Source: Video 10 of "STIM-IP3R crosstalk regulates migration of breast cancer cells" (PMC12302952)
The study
The authors use human MDA-MB-231 breast cancer cells lacking the ER calcium sensors STIM1, STIM2 or both, put single STIM proteins back, and examine calcium signals and migration. IP3 receptors release calcium from the ER, either as brief local events (puffs) or diffusely.

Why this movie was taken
It is one of the re-expression recordings: a STIM1/STIM2 double-knockout cell expressing EYFP-STIM2. Cells carry a calcium dye (brighter when calcium rises; the caption says Cal-520, the figure legend Cal-590), caged IP3, and the calcium buffer EGTA, which limits calcium spread. The bath has 70 µM calcium to avoid store-operated entry. A 405-nm laser pulse (1 s in the figure legend) releases IP3 at 10 s (frame 500). Single-panel TIRF view, near the coverslip; greyscale, with an intensity bar from 100 to 350. Acquired at 50 frames/s, 10 s before and 60 s after uncaging; many frames in this file are repeats. Field about 53 × 44 µm (220 nm/pixel).

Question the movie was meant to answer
Does calcium change after IP3 is released in a cell with only STIM2 restored, and if so when, where and in what spatial pattern?

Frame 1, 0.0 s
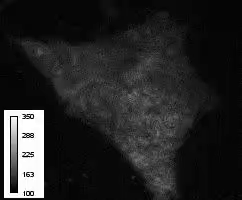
This breast cancer cell, flattened on the coverslip with tapering corners, holds most of its releasable calcium in the ER, at a concentration far above that of the cytosol. IP3 receptors in the ER membrane are the gated exit: they open when they bind IP3 together with a little cytosolic calcium, so one open channel can recruit its clustered neighbours and make a puff lasting a fraction of a second. EGTA intercepts calcium diffusing between clusters, which helps keep puffs from merging into a wave. STIM2, the only STIM restored here, senses ER calcium; in other work it responds to smaller store losses than STIM1. With bath calcium low to limit store-operated entry, uncaging IP3 at 10 s will test how the receptors release calcium when STIM2 is the only STIM present.

For now the IP3 is still caged and the cell appears to be at rest: dye fluorescence is low on the intensity scale throughout, with no focal flare standing far above its surroundings. The slightly brighter mottling in the cell centre and lower process probably reflects uneven dye, closeness of cytoplasm to the glass, or some EYFP-STIM2 signal. One frame cannot exclude small spontaneous release; that needs the rest of the baseline.

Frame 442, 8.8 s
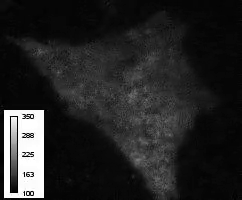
The cell stays near rest up to just before uncaging, but one cluster of IP3 receptors fires on its own. At about 3.8 s a spot in the lower centre flares, spreads over a few micrometres and is gone about a tenth of a second later, as expected of a spontaneous puff. A little resting IP3 probably let one channel open and recruit its neighbours; EGTA and SERCA would then mop up the calcium. Puffs are also seen, very infrequently, in unstimulated HEK cells (PMC5702060).

Elsewhere dye fluorescence stays low, with no other flare and no spreading rise, so SERCA presumably balances the slow leak and keeps the ER filled. The brighter patches in the cell centre, lower process and left-hand tip keep their places for almost 9 s. This persistence supports the earlier reading that they are standing features, such as uneven dye, close contact with the glass or EYFP-STIM2, rather than release. With STIM2 as its only STIM, the cell shows no sustained calcium rise at rest, and spontaneous puffs are rare.

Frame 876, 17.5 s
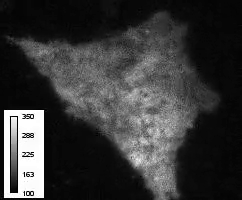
Clusters of IP3 receptors now fire a flurry of puffs while cytosolic calcium climbs across the whole cell. The site in the lower centre that fired once at rest becomes the most active: it flares about ten times, at roughly 10.5, 11.2, 12.4, 13.3, 13.8, 14.8, 15.4, 15.7, 16.7 and 17.4 s. Its strongest puffs are about 3 µm across, and most have faded by the next moment sampled, about 0.1 s later. Weaker, less frequent puffs appear at several other sites, in the centre, right flank, base of the right-hand protrusion, left arm and edge, and lower process. Repeated firing from fixed places fits clustered receptors held in position, as in HEK cells (PMC5702060), with EGTA keeping each event local.

Beneath the puffs, dye fluorescence steps up within about 0.1 s of uncaging, rises slowly to about 14.6 s, then climbs faster and is still rising at 17.5 s. Part of the first step may come from the flash, because companion cells with no large cell-wide rise show a smaller one. The acceleration probably reflects calcium feedback sensitising more receptors while SERCA and EGTA fall behind.

The cell-wide rise has no travelling front; by 17.5 s most of the cell has roughly doubled its resting brightness. The thin right-hand protrusion looks dim but has risen as much in proportion as the left arm, so it probably holds less dye near the glass rather than releasing less. Low bath calcium makes entry a less likely main source.

The standing patches mostly brighten along with their surroundings, favouring uneven dye or glass contact over EYFP-STIM2 as their main cause. No discrete new STIM2 puncta are evident.

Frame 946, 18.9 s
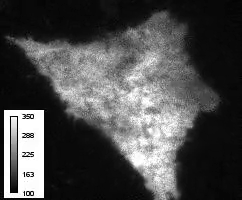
The IP3 receptors are now adding calcium to the cytosol faster than SERCA and EGTA remove it, and puffs ride on a steepening cell-wide rise. The dye brightens across the cell throughout the interval, with the steepest gain towards its end. This extends the acceleration seen earlier and fits calcium feedback recruiting more receptors. The centre, left arm and upper lobe rise almost together and no front crosses the cell, so most release is probably spread over many sites. The right-hand protrusion remains dim but keeps nearly the same pace in proportion to its resting brightness.

The lower-centre cluster keeps firing, with separate flares near 17.7, 18.0 and 18.3 s rather than one long event. Other clusters join in: the upper lobe flares at 17.7 s, the edge of the lower process at 17.8 s, and a weaker probable puff appears to the right of centre at about 18.9 s. Each stands out less as the surrounding calcium rises. This probably reflects smaller puffs from a partly drained ER, a brighter background, or both.

By 18.9 s the brightest patches reach the top of the display range, which could hide further puffs there.

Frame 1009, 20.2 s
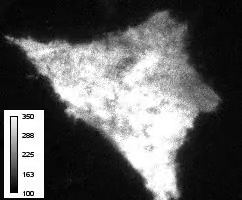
The cell passes its fastest calcium rise, at about 19.1 s, and the increase is now carried by diffuse release rather than distinct puffs. The IP3 receptors still add calcium faster than it is cleared, and dye fluorescence climbs at every step from 18.9 to 20.2 s. EGTA binds calcium slowly and in finite amount, so sustained release may be outrunning the free buffer as well as SERCA.

No clear puff stands out where the display can still be read, although puffs as strong as the earlier large ones should be visible there. In HEK cells, too, puffs stop during the rising phase, as the ER partly empties, while diffuse release carries calcium on to its peak (PMC7253181). The same change of mode probably happens here. It cannot be followed at the busiest site, because the centre and lower process reach the top of the display.

The left arm, centre and upper lobe brighten in parallel and no front travels between them. The right-hand protrusion stays dimmest but has gained about as much in proportion to its resting level as the left arm. Small dim islands in the centre keep their places, probably marking organelles that exclude dye or membrane farther from the glass. The bright patch at the edge of the lower process brightens steadily with its surroundings, so it is a standing feature here rather than a puff. No new STIM2 puncta can be distinguished.

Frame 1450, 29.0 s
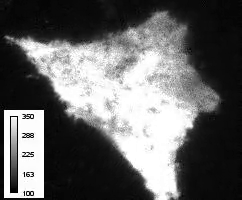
The cell passes its calcium peak: clearance now slightly exceeds release, and the cytosol begins a slow recovery. Dye fluorescence rises until about 23 s, some 13 s after uncaging, changes little to 24.6 s, then eases down, but at 29.0 s is still above its 20.2 s level. Because the centre and lower process stay at the top of the display, the turn is read from the left arm, the right flank and the dim central islands, which nearly fill in around 23 s and then re-emerge in the same places.

The decline is shared across these regions with no retreating front, as expected if many dispersed IP3 receptors release less. Probable causes are receptor inhibition by high calcium, a partly drained ER and falling IP3, while SERCA and plasma-membrane pumps keep working. The slow fall suggests some release persists; bleaching could add slightly to it. No puffs stand out at these moments, and STIM2 puncta cannot be distinguished.

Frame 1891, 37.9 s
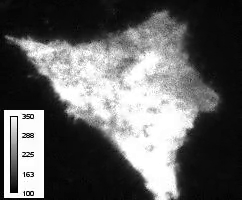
Clearance keeps its edge over release only until about 32 s; then the two come close to balance and the recovery stalls. From 29.0 to 32 s dye fluorescence falls by about 5% in the left arm, upper lobe, right flank and right-hand protrusion together, and from there to 37.9 s it barely changes. No region leads and no front retreats, which again fits many dispersed IP3 receptors quietening rather than one source shutting off.

Almost 28 s after uncaging, the cell is still far above rest. IP3 probably persists and keeps some receptors open, so SERCA returns calcium to an ER that still leaks it. EGTA loaded during the rise may also give calcium back as the free level falls, stretching the tail. A decline that stops this abruptly is hard to explain by steady bleaching.

No puff stands out in the readable parts of the cell, though the centre and lower process remain largely at the display limit. The ER has probably lost enough calcium to engage STIM2, but no new puncta can be distinguished beneath the dye.

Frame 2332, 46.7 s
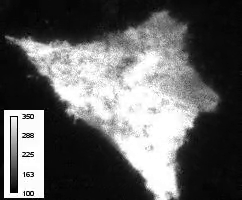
Release and clearance stay close to balance, so cytosolic calcium holds high almost 37 s after uncaging. Dye fluorescence in the left arm, upper lobe and right flank dips very slightly to about 40 s and then creeps up by about 2% to 46.7 s. IP3 receptors probably keep leaking calcium from the ER about as fast as SERCA returns it, with IP3 still present and EGTA perhaps giving calcium back. The upward creep could mean that release slightly outpaces clearance, or could be slow drift in illumination or focus, because it is so small. It makes bleaching a less likely main cause of the earlier decline, since steady bleaching should have continued to dim the cell.

No region departs from the rest and no puff stands out in the readable parts of the cell. The elongated bright patch near the centre persists unchanged, far longer than a puff, so it is probably a dye-rich or closely attached region. No new STIM2 puncta can be distinguished, and changes within the display-limited centre and lower process would go unseen.

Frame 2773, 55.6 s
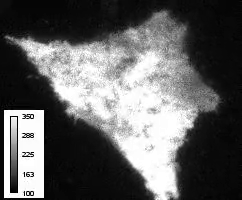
The cell holds its high-calcium plateau until about 51 s, then clearance regains a slight edge. Dye fluorescence is flat from 46.7 to about 50 s and falls by about 3% by 55.6 s, in the left arm, upper lobe, right flank and right-hand protrusion together. Companion cells with no large calcium rise also dim slightly late in their recordings, so bleaching or drift could account for part of this.

A balance lasting from about 32 to 51 s suggests that IP3 receptors keep cycling calcium with SERCA, probably because some IP3 remains. With bath calcium low, plasma-membrane pumps should slowly drain the cell unless a small entry offsets them. STIM2 could support such entry, but this recording cannot separate it from ER release or from calcium returned by EGTA.

No puff stands out in the readable parts, and the standing features keep their places, so the late signal remains diffuse where it can be read.

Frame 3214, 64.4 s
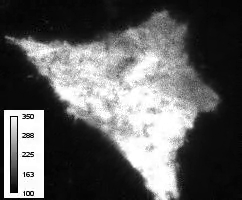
Clearance keeps a slight edge over release, so the cell comes slowly off its plateau, though cytosolic calcium is still far above rest 54 s after uncaging. Dye fluorescence slips by about 4% between 55.6 and 64.4 s. The left arm, upper lobe, right flank and right-hand protrusion all fall by a similar small share, and the margins of the display-limited centre drop back into the readable range.

The loss is shared and gradual, with no retreating front and no puff in the readable areas. That fits dispersed IP3 receptors closing slowly as IP3 is broken down, while SERCA and plasma-membrane pumps keep removing calcium. Bleaching or drift could explain a good part of so small a drop. If STIM2 supports any entry here, it does not visibly prevent this decline; no new puncta can be distinguished.

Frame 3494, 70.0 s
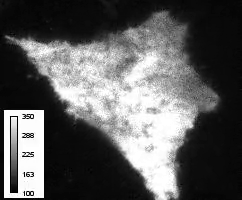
The cell ends the recording with cytosolic calcium still high but slowly falling 60 s after uncaging. From 64.4 to 70.0 s dye fluorescence slips by another 3% or so, in the left arm, upper lobe, right flank and right-hand protrusion together, so clearance still slightly exceeds release, with bleaching or drift possibly adding to the drop. IP3 receptors probably still leak calcium that SERCA recaptures, with EGTA perhaps returning some. No puff or new STIM2 puncta can be distinguished, although much of the centre and lower process remains unreadable.

Overall, with STIM2 as its only STIM, this cell answers IP3 with a flurry of puffs, led by one cluster in the lower centre, and a cell-wide rise that accelerates, peaks about 13 s after uncaging and recovers only partly. Distinct puffs are last seen at about 18.9 s, so calcium reaches its peak and stays high through apparently diffuse release. The companion double-knockout cell shows puffs to the end with almost no cell-wide rise, whereas the STIM1-restored cell gives puffs followed by a large diffuse rise much like this one. Single cells cannot prove that STIM2 makes this difference, but they are consistent with a restored STIM favouring the diffuse mode.

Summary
IP3 receptors let calcium out of the ER when IP3 and a little cytosolic calcium bind them; SERCA returns it to the store, plasma-membrane pumps expel it, and EGTA limits its spread between receptor clusters. In this cell, with STIM2 as its only STIM, one cluster in the lower centre fired a single spontaneous puff at about 3.8 s and the rest stayed quiet. After uncaging, the same cluster fired repeatedly between 10.5 and 18.3 s and weaker puffs appeared at several other sites. Beneath them the whole cell stepped up within about 0.1 s, rose slowly to about 14.6 s and then accelerated, fastest near 19.1 s, probably through calcium feedback on the receptors. The last distinct puff came at about 18.9 s, yet calcium went on rising to a peak near 23 s. It fell by roughly a seventh to 32 s, held to about 51 s, then slipped slowly and was still far above rest at 70.0 s. Residual IP3, calcium returned by EGTA or slight entry may sustain this tail. No new STIM2 puncta could be distinguished beneath the dye.

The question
Yes: after IP3 release, this STIM2-only cell produces both puffs and a cell-wide rise. The puffs begin within half a second and are clearest from 10.5 to 17.4 s; 11.2, 14.8 and 15.7 s show the strongest. The diffuse rise needs 10.3, 17.5, 20.2 and 23 s compared: it has no travelling front, and most of the cell doubles its resting brightness within about a second of 17.3 s. The dim right-hand protrusion gains about as much in proportion as other readable regions. After about 19 s no puff is evident where the display is readable, but saturation hides the busiest site. For comparison, the double-knockout cell shows puffs throughout with almost no cell-wide rise, and the STIM1-restored cell shows early puffs and then a large diffuse rise. This is consistent with a restored STIM favouring diffuse release. It is one cell of each kind, and IP3 dose, EGTA loading and STIM expression may differ. The wild-type cell, with both STIMs, also shows mainly puffs, so having STIM2 is not enough by itself.

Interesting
1. Distinct puffs disappear while calcium is still climbing. In HEK cells puffs stop before the peak as the ER partly empties, and diffuse release continues (PMC7253181); the same may happen here. The end of puffs is fairly certain in readable regions, the cause is not. Unsaturated recording with an ER calcium sensor would test it.

2. One cluster dominates: it fires about a dozen times, and also once before IP3 was released. It may hold more receptors or sit where they are better primed. The repeated firing is clear; the reason is a guess. Imaging tagged IP3 receptors together with STIM2 would show whether the site is special.

3. Calcium stays high for most of a minute after a brief pulse. Persistent IP3, slow clearance or STIM2-supported entry could explain it. The plateau is clear where the display is readable; bleaching or drift may add to the late slip. Calcium-free bath, an Orai blocker and an IP3 reporter would separate these.

